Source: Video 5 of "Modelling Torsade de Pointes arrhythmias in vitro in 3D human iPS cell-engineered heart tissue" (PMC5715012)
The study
The authors build beating multi-layered cardiac tissue sheets from human iPS cell-derived cardiomyocytes mixed with mesenchymal cells, lay them on a multi-electrode probe, add drugs that block the IKr potassium channel, and follow electrical activity and contractile movement.

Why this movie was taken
To record motion and extracellular field potential simultaneously in one sheet treated with E-4031 (IKr blocker, 2 µM). Top: the sheet, overlaid with a colour map of motion amplitude computed from live images by block matching (Motion Vector Prediction); no dye is used. Contraction and relaxation both count as positive motion. No colour key is printed; purple appears to be least motion and red most. The small central dot grid matches the 8 × 8 electrode array in size. Bottom: field potential trace (green), with a time axis labelled 6 to -6 s from left to right and a yellow arrow at 0. There is no running clock; playback speed is not stated. Scale bar 1 mm.

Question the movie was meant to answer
Where does motion start, how does it travel across the sheet, and do its pattern and the electrical trace change during the recording?

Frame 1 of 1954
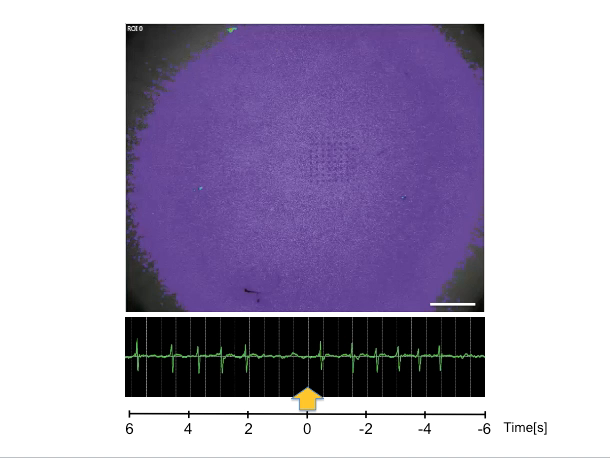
This sheet is a multilayered human cardiac tissue: iPS cell-derived cardiomyocytes that generate action potentials and force, mixed with mesenchymal cells, lying over an electrode array. In such tissue, spontaneously active cells normally start each beat, gap junctions pass the depolarization from cell to cell, and calcium entry and release then drive contraction. The IKr (hERG) current helps repolarize each cell. E-4031 blocks it, so action potentials should lengthen, favouring early afterdepolarizations and uneven recovery that can support ectopic beats or re-entry. The motion map can show whether beats spread as orderly waves or along altered paths.

At this moment the sheet appears mechanically at rest, with almost all of it at the least-motion level, although a first frame may lack the comparison that block matching needs. The trace agrees: its zero mark falls in a gap of about 2.5 s between two runs of sharp spikes, each a depolarization of tissue near the electrodes. Within the runs, spikes recur about every 0.7 to 1.2 s, so the displayed rhythm is already irregular and clustered. Triggered activity, transient re-entry or intermittent pacemaking could all produce such runs; without a drug-free record or a visible wavefront, this frame cannot choose between them or prove E-4031 is responsible.

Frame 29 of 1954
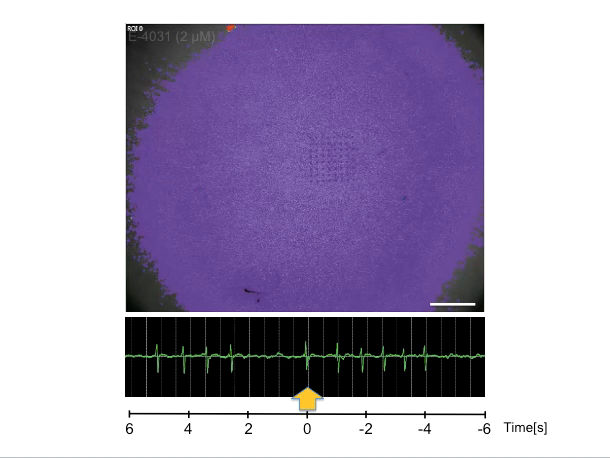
The tissue over the electrodes has now reached the first depolarization after the roughly 2.5 s pause: the trace has advanced about 0.5 s and a spike stands at zero. The sheet still shows no contraction wave, plausibly because calcium release and crossbridge force lag the upstroke, though exact alignment of trace and map is not established. A spot at the upper rim stays at high motion without pulsing or spreading, so it is not evidence of a pacemaker.

Since the trace moves toward the past side, the next run can be read ahead: intervals shorten from about 1.05 to 0.7 s. A low, slow deflection follows the previous run's last spike by about 1.6 s. If this is repolarization, that beat recovered very late, as IKr block predicts, and spikes 0.7 to 1.2 s apart would then favour triggered beats or re-entry. It could also be a distant or non-propagated event.

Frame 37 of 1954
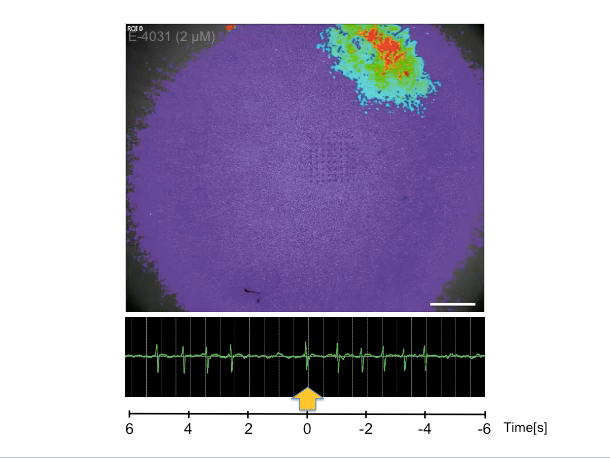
The sheet has begun its first visible contraction after the pause, in cardiomyocytes near the upper rim, to one side of the electrode array. A patch about 2 to 3 mm across moves most strongly in its interior and more weakly along the side facing the array, as expected if the inner cells were activated first and force is only starting to rise at the edge. The patch appears abruptly and is cut off by the field's border, so the initiating site may lie inside it or beyond view; a wave direction is not yet shown.

The tissue over the electrodes is still mechanically quiet although its spike sits at zero. This fits depolarization running ahead of calcium-driven shortening, but the trace has not advanced, so the delay cannot be measured. The constant rim spot lies about 2 mm from the patch, further evidence against it as pacemaker. A normal pacemaker or a drug-provoked ectopic focus could start such a beat; the preceding pause makes re-entry less likely for this one.

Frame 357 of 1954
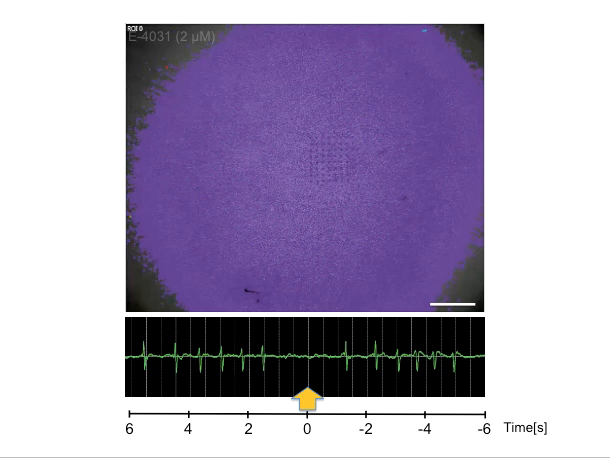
The sheet has completed a six-beat run and is resting in the next pause. Its opening beat swept the whole tissue: from the upper rim the contraction crossed the array and centre and reached the far end about 0.2 s later, roughly 3 cm/s. So the muscle over the array can contract strongly.

The later beats were different. The quadrant between the upper rim and the opposite flank stopped moving, apart from part of it in the last beat, and rim and flank contracted as separate patches that joined across or below the array. Failed recovery in that quadrant would fit IKr block, with either a second focus or hidden slow conduction exciting the flank. Contraction can also start at several sites in such sheets while excitation spreads one way (PMC7511828), so two patches do not prove two sources.

Each beat ended with a weaker second pass, rim to margin, as the muscle relaxed; the final arc near the margin was that pass. The last spike now lies 1.5 s in the past. This pause lasts about 2.8 s, and the next run tightens from about 1.0 to 0.65 s, with slow humps between later spikes that incomplete repolarization could produce.

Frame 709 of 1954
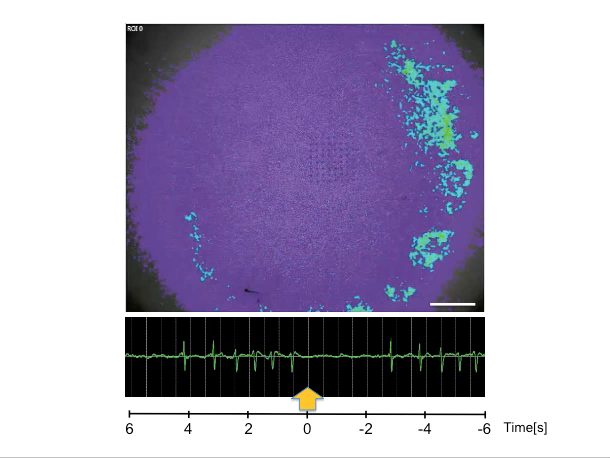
The cardiomyocytes have finished another six-beat run that repeats the first: its opening beat spread from the upper rim over the whole sheet, and afterwards the quadrant between rim and opposite flank hardly moved. What changed through the run is timing. The flank beside the array went from contracting with the rim to leading it by about 12 frames (0.2 s) in the last two beats. In the last beat contraction appeared in the flank level with the array, swept down and around below it and up the opposite side; the rim contracted strongly before that front arrived, and the two merged. Motion from the preceding beat was still fading on the far side when the flank contracted. Re-entry through tissue too weakly moving to show could explain the flank's early beats, as could a second focus; no closed circuit is visible.

A weaker second pass followed and faded last at the far margin, again relaxation. Within the run, intervals shorten from 1.0 to about 0.6 s, slow humps recur and later spikes lose their upward phase, suggesting altered propagation or incomplete recovery under IKr block. The pause is now about 3.3 s, after 2.5 and 2.8 s.

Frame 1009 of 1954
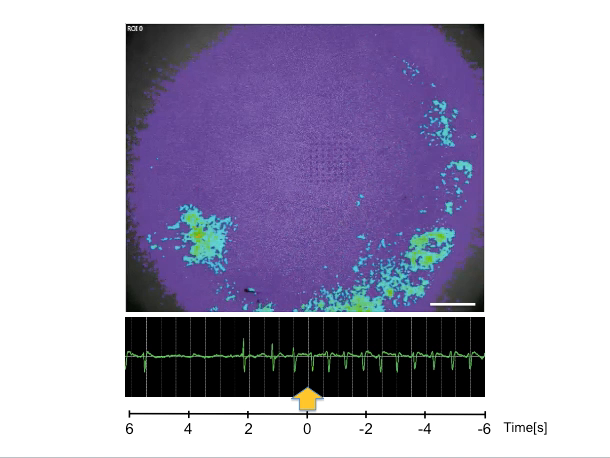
The sheet has moved from short bursts into sustained fast beating. After the 3.3 s pause, the new run again opened with one contraction from the upper rim that crossed the whole sheet, array included, so all of this tissue could still shorten after a rest. From the second beat the quadrant between rim and opposite flank fell silent and the tissue over the array barely moved, although its spikes continued. Spike intervals fell from about 1.0 to 0.55–0.65 s, and the part of the trace still to come holds that rate for at least 5 s without the stop that ended earlier runs. Spikes again lose their upward phase, so excitation probably reaches the electrodes differently once the rhythm is fast.

Within one rapid beat, rim and lower flank contract separately, then their motion joins below the array, and a weaker relaxation pass follows. The flank first lagged the rim, then matched it, and is now contracting again before the rim and before the far margin settles. The rate-dependent silence suggests conduction block or weak contraction in tissue that has not recovered, as IKr block would favour. Repeated firing from two sites and a hidden re-entrant path both remain possible.

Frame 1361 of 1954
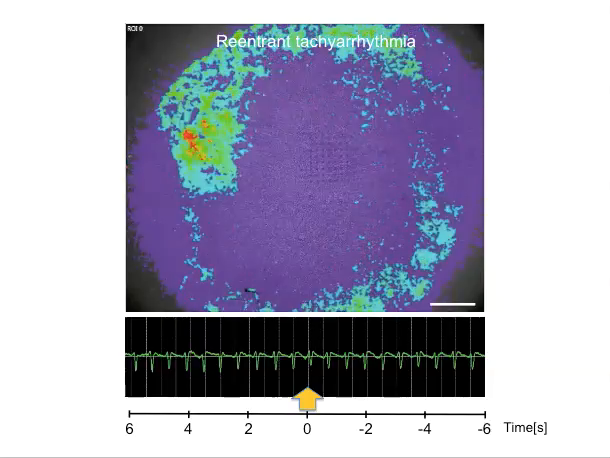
The sheet has passed into sustained re-entry: one contraction wave circles the still tissue over and beside the array and re-excites its own starting point. The flank led the upper rim by more on each beat, from about 4 to over 24 frames. From frame 1037 its strong front ran below the array and up the opposite side, meeting a separate rim contraction; by about frame 1133 that front ran straight on into the rim. At frame 1177 the quadrant silent since this run's opening beat contracted again, joining rim to flank, and the visible loop closed counterclockwise as viewed. About five laps followed, each about 36 frames or 0.6 s, matching the now regular spikes. The authors label this re-entrant tachyarrhythmia.

A weaker relaxation wave follows each front by about half a lap. The earlier rim patches were strong and had their own relaxation, so they were real contractions. A second source overtaken by the flank's wave, or a loop whose hidden arm regained force, would both fit.

Mid-ring the path is roughly 14 mm, implying about 2.3 cm/s, somewhat slower than the run-opening waves. IKr block probably helped by making recovery uneven. The core contracted fully in this run's first beat, so it is not incapable muscle; it may be blocked, or excited while hardly moving.

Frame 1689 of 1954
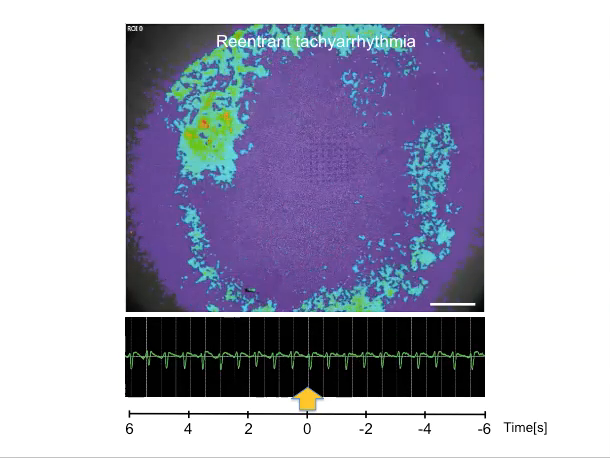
The sheet is holding the re-entry steadily, with no sign of termination or break-up. After about nine more laps, the contraction front still runs counterclockwise around the quiet tissue over the array, down the same flank, and averages about 36.5 frames per lap. The relaxation wave still follows about half a lap behind. Spikes now stand about 0.6 s apart through the whole displayed 12 s, roughly 100 per minute, with no pause or return of the upward phase.

A path this repeatable suggests an anchored circuit. Its length and conduction speed probably set the rate, and each region recovers before the front returns, even with IKr blocked. The still core is about 2.4 mm across and does not visibly drift or shrink. Because this same tissue contracted strongly in the run-opening beats, a fixed scar-like patch is an unlikely anchor; a functional core kept from recovering by the fast rhythm fits better, though local weak coupling could still hold it in place.

The array lies inside the core, toward one side, and still records a spike each lap. That makes a fully silent core less likely, although the electrodes could be sensing excitation nearby.

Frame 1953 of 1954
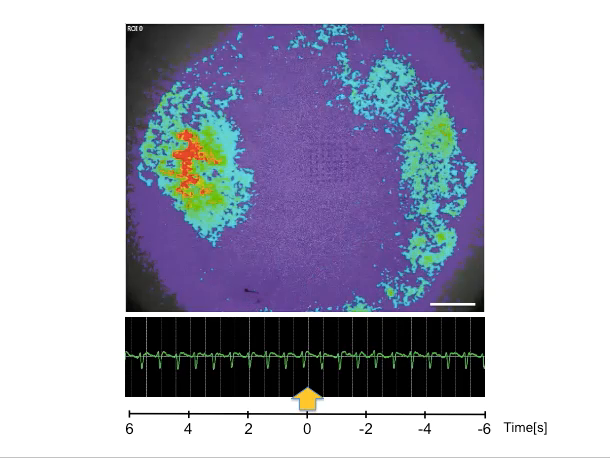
The re-entry outlasts the recording. The contraction front completes further counterclockwise laps around the still core and is descending the same flank again, with relaxation fading on the opposite side. Spikes stay about 0.6 s apart across the displayed 12 s, with no pause or break-up, and single laps vary only between about 34 and 39 frames.

The wave does not travel evenly. Averaged over the re-entrant laps, it moves at about 2 cm/s both down the strongly contracting flank and along the path below the array and up the opposite side, but roughly twice as fast across the upper rim into the quadrant that had been silent during the faster beats of earlier runs. That quadrant now takes part in every lap, so its earlier silence was reversible. Its motion is weak and patchy, and motion tracks force rather than voltage, so uneven electromechanical delay or passive pulling by neighbours could make the crossing look faster than the excitation is.

Overall, this sheet went from clustered beats separated by pauses to one stable circuit. IKr block probably favoured the change, but the initiating block is inferred from where motion failed, and without a drug-free record of this sheet E-4031's role remains an inference.

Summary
Cardiomyocytes in this sheet depolarize, pass excitation through neighbouring cells and shorten; the map shows the mechanical result. At about 60 frames/s (beat spacing on the map matches spike spacing on the trace), the movie spans roughly 32 s. Two six-beat runs (contraction onsets in frames 37–281 and 449–677) are separated by full mechanical rest. Each opens with a contraction that sweeps the whole sheet, centre included, from the upper rim at roughly 3–4 cm/s. In later beats, intervals fall from about 1.0 s to 0.6–0.7 s, the quadrant between rim and opposite flank stops moving, and rim and flank contract as separate patches. A third run began at frame 873 (14.5 s), close to the 14 s at which the authors place the transition, and never stopped. In it the flank led the rim by more on each beat until, at frame 1177 (19.6 s), the silent quadrant contracted again and the loop visibly closed. One front then circled counterclockwise around a still core about 2.4 mm across, 36.5 frames (0.6 s, near 100 per minute) per lap, with relaxation half a lap behind, to the end. IKr block would be expected to delay repolarization and make recovery uneven, favouring triggered beats and one-way block. No drug-free record of this sheet is shown; another movie of the study shows an untreated sheet beating regularly about every 2 s.

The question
Largely answered. All three runs open at the upper rim, beside the array (frames 37, 449, 873), but the patch meets the field border, so the true origin may lie outside. The opening wave reaches the far flank about 12 frames later. Later beats start at two places, rim and flank, whose motion joins across or below the array. The authors describe waves from different origins that interfere and induce re-entry, which fits. A caution is that contraction can start at several sites while excitation spreads one way (PMC7511828). The change to circular travel builds up over frames 1009–1177. The trace changes too, from clustered biphasic spikes with pauses to regular, mainly downward spikes. What starts each run, and whether the flank beats were focal or already part of a hidden loop, remain unresolved.

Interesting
The quadrant between rim and flank moves in every run's first beat, hardly at all in later beats except part of it in the first run's last one, and then in every re-entrant lap. This looks like reversible, rate-dependent block, the likely substrate for one-way conduction. Sure of the pattern, less of the cause; simultaneous voltage and calcium mapping would separate block from weak contraction.

The flank's lead over the rim grows beat by beat (to 0.2 s in run two, over 0.4 s in run three) before the loop closes. Run two stopped with the same drift under way, so the drift alone is not enough. Focal beats starting an episode that re-entry then sustains has been reported in a dofetilide-treated dog model of Torsade de Pointes (PMC10411729). Timed pacing bursts, with and without E-4031, could test what tips the sheet.

The still core contracted strongly in run-opening beats, so it is not simply stiff or mesenchyme-rich tissue, and the array inside it records a spike every lap. It may be excited but hardly moving, or held unrecovered. Small ring-like motion islands recur at the far margin and probably mark fixed tissue structure; voltage mapping, then staining for troponin, connexin-43 and mesenchymal markers, would test both.

Pauses lengthened (2.5, 2.8, 3.3 s) as runs quickened. Overdrive suppression of a pacemaker is possible, but three pauses are weak evidence.

